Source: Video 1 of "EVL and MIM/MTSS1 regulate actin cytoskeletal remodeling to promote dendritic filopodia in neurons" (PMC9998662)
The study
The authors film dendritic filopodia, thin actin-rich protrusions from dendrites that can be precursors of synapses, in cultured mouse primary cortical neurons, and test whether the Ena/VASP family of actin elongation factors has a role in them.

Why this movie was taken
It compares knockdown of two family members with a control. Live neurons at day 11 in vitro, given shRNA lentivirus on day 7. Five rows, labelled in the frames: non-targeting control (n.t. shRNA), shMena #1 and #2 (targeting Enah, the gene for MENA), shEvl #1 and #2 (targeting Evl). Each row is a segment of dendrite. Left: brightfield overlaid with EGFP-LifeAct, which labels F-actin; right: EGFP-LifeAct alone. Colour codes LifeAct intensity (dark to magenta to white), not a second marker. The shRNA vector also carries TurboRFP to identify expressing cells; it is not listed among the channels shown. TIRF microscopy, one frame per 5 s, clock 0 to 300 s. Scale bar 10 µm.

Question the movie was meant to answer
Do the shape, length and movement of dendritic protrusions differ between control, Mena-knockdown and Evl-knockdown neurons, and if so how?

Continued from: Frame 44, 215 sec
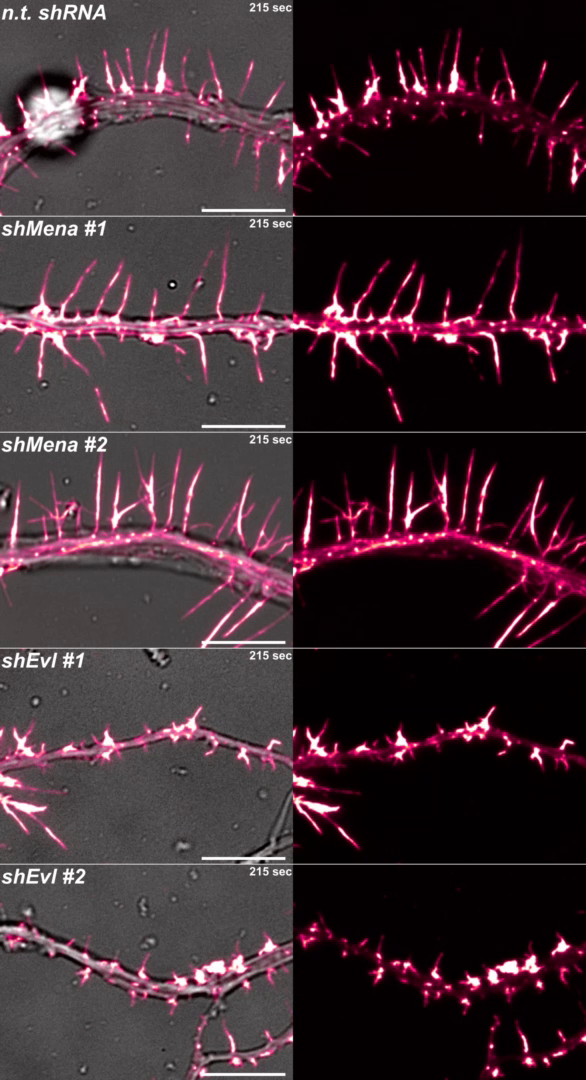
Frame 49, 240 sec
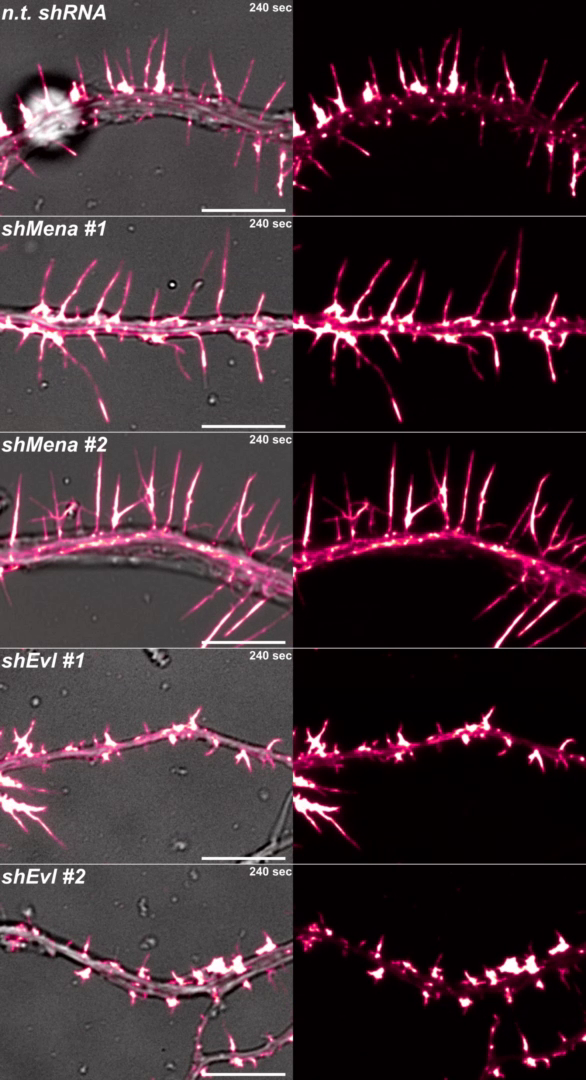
The long Mena #1 filopodium below the large cluster is rebuilding its actin bundle after a third break. The mid-shaft gap closes into a thin, continuous thread by about 230 s, while the dense distal segment and tip stay in place. Another cycle of loss and recovery favours reversible bundle thinning over severing, though the shaft settling back into the TIRF field would look similar. In its shorter neighbour, by contrast, the dense bundle recedes from tip to base, about 2.5 µm in 30 s, leaving a faint trace near the old tip. That one-way retreat is what retrograde flow produces once tip assembly stops.

In Mena #2, the limb of the branched pair grows a further micrometre or so as a thin process, and a filopodium at the far end of the same row lengthens by about 1 µm. These are clear extensions despite Mena knockdown.

In the control, the bent upper filopodium loses nearly all its shaft signal, a slender lower filopodium regains F-actin toward its tip, and a basal wedge in the central upper group broadens.

The dense shEvl #1 spike at the bend persists at about 3 µm without extending, as nearby tufts splay into short points. shEvl #2 clumps again only change shape.

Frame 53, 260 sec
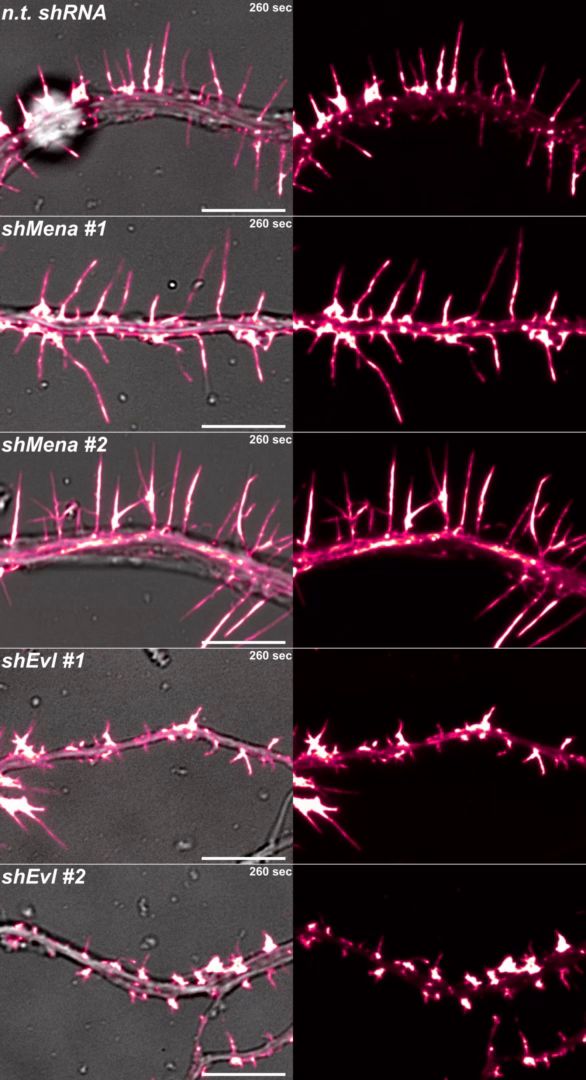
The long Mena #1 filopodium below the large cluster has rebuilt its bundle. F-actin fills the mid-shaft by about 250 s while the dense distal segment thins and the tip stays put, completing a third loss-and-recovery cycle. Rearward transport of distal filaments plus new assembly could explain this, though movement of the shaft into the TIRF field could add to it. One of the central pair loses distal F-actin by 250 s, then regains a faint trace toward its old tip, so its protrusion probably persists as well. The slender limb stays dim, and the short filopodium near it keeps withdrawing. In Mena #2, the growing limb of the branched pair reaches about 7 µm, having added roughly 2.5 µm since 185 s, and the filopodium at the end of the row also lengthens slightly.

In the control, the tallest filopodium's labelled tip reaches about 1 µm farther as its dense base slims, so net elongation does not require a persistent basal build-up. Its neighbour withdraws by about 1 µm. A wedge nearer the bright round body grows meanwhile.

The shEvl #1 spike at the bend still stays short, and a forked tuft nearby sharpens its points. shEvl #2 clumps separate and reshape, again without sustained extension.

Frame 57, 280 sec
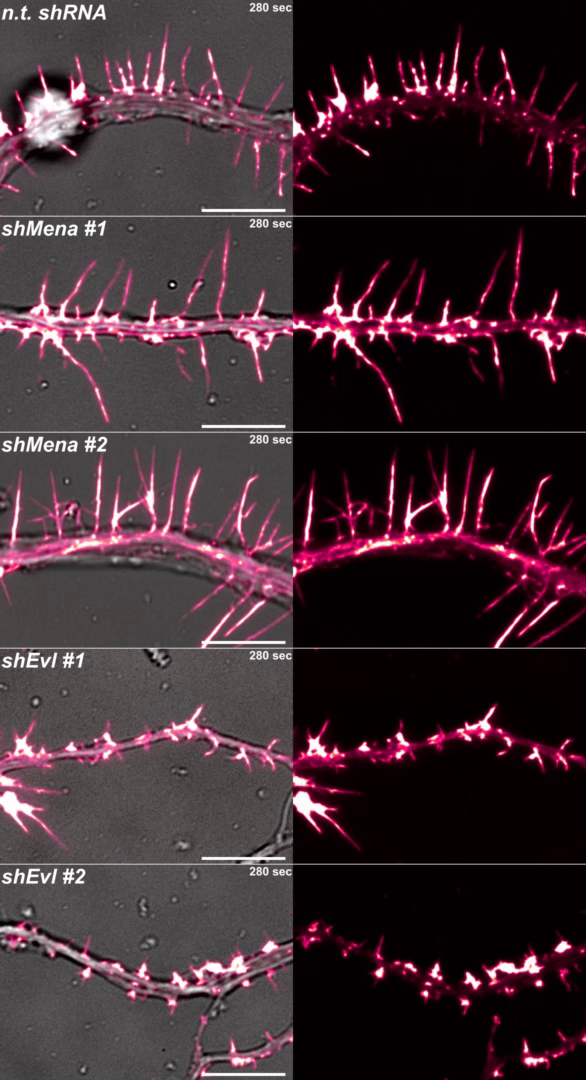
F-actin in the Mena #1 neuron is being redistributed filopodium by filopodium. The slanted filopodium beside the tallest one regains F-actin along its dim shaft, and the tallest itself fills in distally, both without clear tip advance. The thicker limb midway along the dendrite instead adds a faint tip extension of about 1–2 µm by 270 s, so fast elongation remains possible despite Mena knockdown. Meanwhile, the shorter neighbour of the long filopodium below the cluster keeps losing its bundle down to the base and leaves only a faint trace. The long filopodium stays continuous, so this loss is local; its steady tip-to-base course fits flow and disassembly without new assembly better than the shaft leaving the TIRF field. In Mena #2, the newly extended limb holds its length, and the tip of one filopodium bends over into a hook.

In the control, the tallest central filopodium loses about 0.5 µm and its neighbour about 1 µm, and a lower filopodium keeps a dense tip without advancing.

The forked shEvl #1 tuft loses its sharpened points and shrinks, the spike at the bend gains at most 0.4 µm, and shEvl #2 clumps flatten and spread along the dendrite. These short projections are made and dismantled without maturing into long bundles.

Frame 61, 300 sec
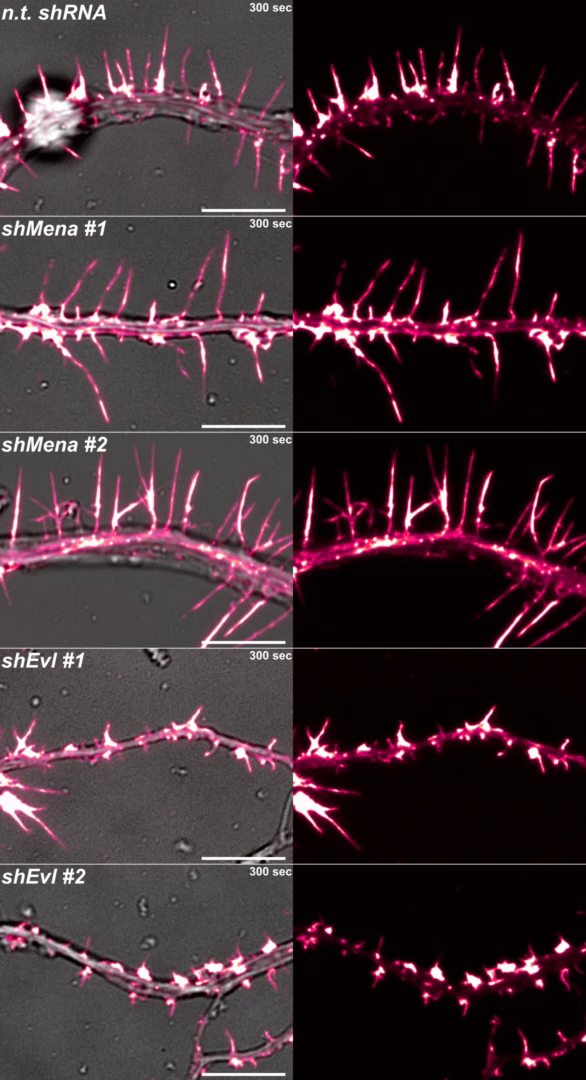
The filopodia end the movie still remodelling F-actin. In Mena #1, the upright filopodium on the large cluster loses distal continuity by 295–300 s, leaving fragments toward its old tip, while the tallest filopodium gains a dense distal segment without advancing. The short filopodium midway along the dendrite ends near 2.3 µm, down from 5 µm at 190 s, a sustained withdrawal. The thicker limb's faint extension has not filled in. Mena #2 keeps its new limb at about 7 µm while a thick filopodium withdraws slightly.

In the control, F-actin thickens at central filopodial bases, and the arched short filopodium parts from its neighbour, leaving a curled hook. Dense tips on lower filopodia dim with little shortening.

The shEvl #1 tuft at the dendrite's bend forks again, the forked protrusion farther along packs F-actin into a clump at its base, and the broad shEvl #2 patch separates into clumps, but no stub becomes a long filopodium. Across these segments, Evl knockdown coincides with poor sustained elongation despite active turnover, whereas Mena-depleted dendrites keep long filopodia and extend new ones. This suggests EVL is the more limiting of the two here, though more cells and a rescue experiment are needed.

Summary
Dendritic filopodia are built around F-actin bundles whose length reflects tip assembly against retrograde flow and disassembly. Retrograde flow is visible: F-actin features drift toward the base at roughly 2–3 µm/min in the clearest control and Mena #1 filopodia and at about 0.5–1 µm/min in Mena #2. Many tips meanwhile hold position.

Others move. The tallest control filopodium grows from about 5 to 9 µm by 260 s, and transient F-actin wedges form at control bases (90 s) and shrink by 155 s. In Mena #1, one long filopodium loses and refills its mid-shaft three times, while a short one withdraws by about 2.5 µm (190–300 s). In Mena #2, which changes slowly between frames, one filopodium extends about 2 µm by 100 s and a limb another 2.5 µm (185–260 s).

Evl-knockdown dendrites carry mostly 2–3 µm stubs and tufts that split, regroup and fork. Brief extensions of about 1 µm occur (shEvl #1, 65 s; shEvl #2, 165 s) but are withdrawn. Persistent capping or branched networks may explain this; neither was measured.

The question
Partly. Shape and length differ clearly throughout. Control and both Mena-knockdown dendrites bear slender filopodia, the longest 10–13 µm after Mena knockdown; both Evl-knockdown dendrites bear mostly short, broad or forked protrusions, with two of about 4 µm on shEvl #1. Agreement between two hairpins per gene strengthens this, and a companion movie shows similar stubs in day-11 EVL-knockout neurons, though longer protrusions at days 7 and 9. EVL seems the more limiting.

For movement, Mena-knockdown tips extend and withdraw over micrometres as control tips do, so MENA is not essential for motility here. Evl-knockdown actin stays active, but extensions are small and short-lived. One segment per condition, with no knockdown level or rescue shown, cannot establish frequency or cause.

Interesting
1. The long Mena #1 filopodium thins at mid-shaft near 105, 145 and 220 s and refills each time with its tip in place. Its membrane may persist while filaments turn over. The signal changes are clear, and visible rearward flow favours turnover, but the shaft could also leave the TIRF field. A membrane marker with 3D or combined TIRF–epifluorescence imaging would test this.

2. Control filopodia form transient basal wedges, which could be Arp2/3 networks or actin delivered by retrograde flow. In a companion movie, dense bases in one wild-type dendrite slim after CK-666, which inhibits Arp2/3; that is suggestive only. Imaging tagged Arp2/3 with actin speckles or photobleaching would separate the two.

3. Mena #2 flow is several-fold slower than Mena #1 flow, yet its filopodia are equally long. Slow flow could let slow assembly sustain length, or may just be variation between cells. Measuring flow and tip speed in many control and knockdown cells, with and without blebbistatin, would tell.

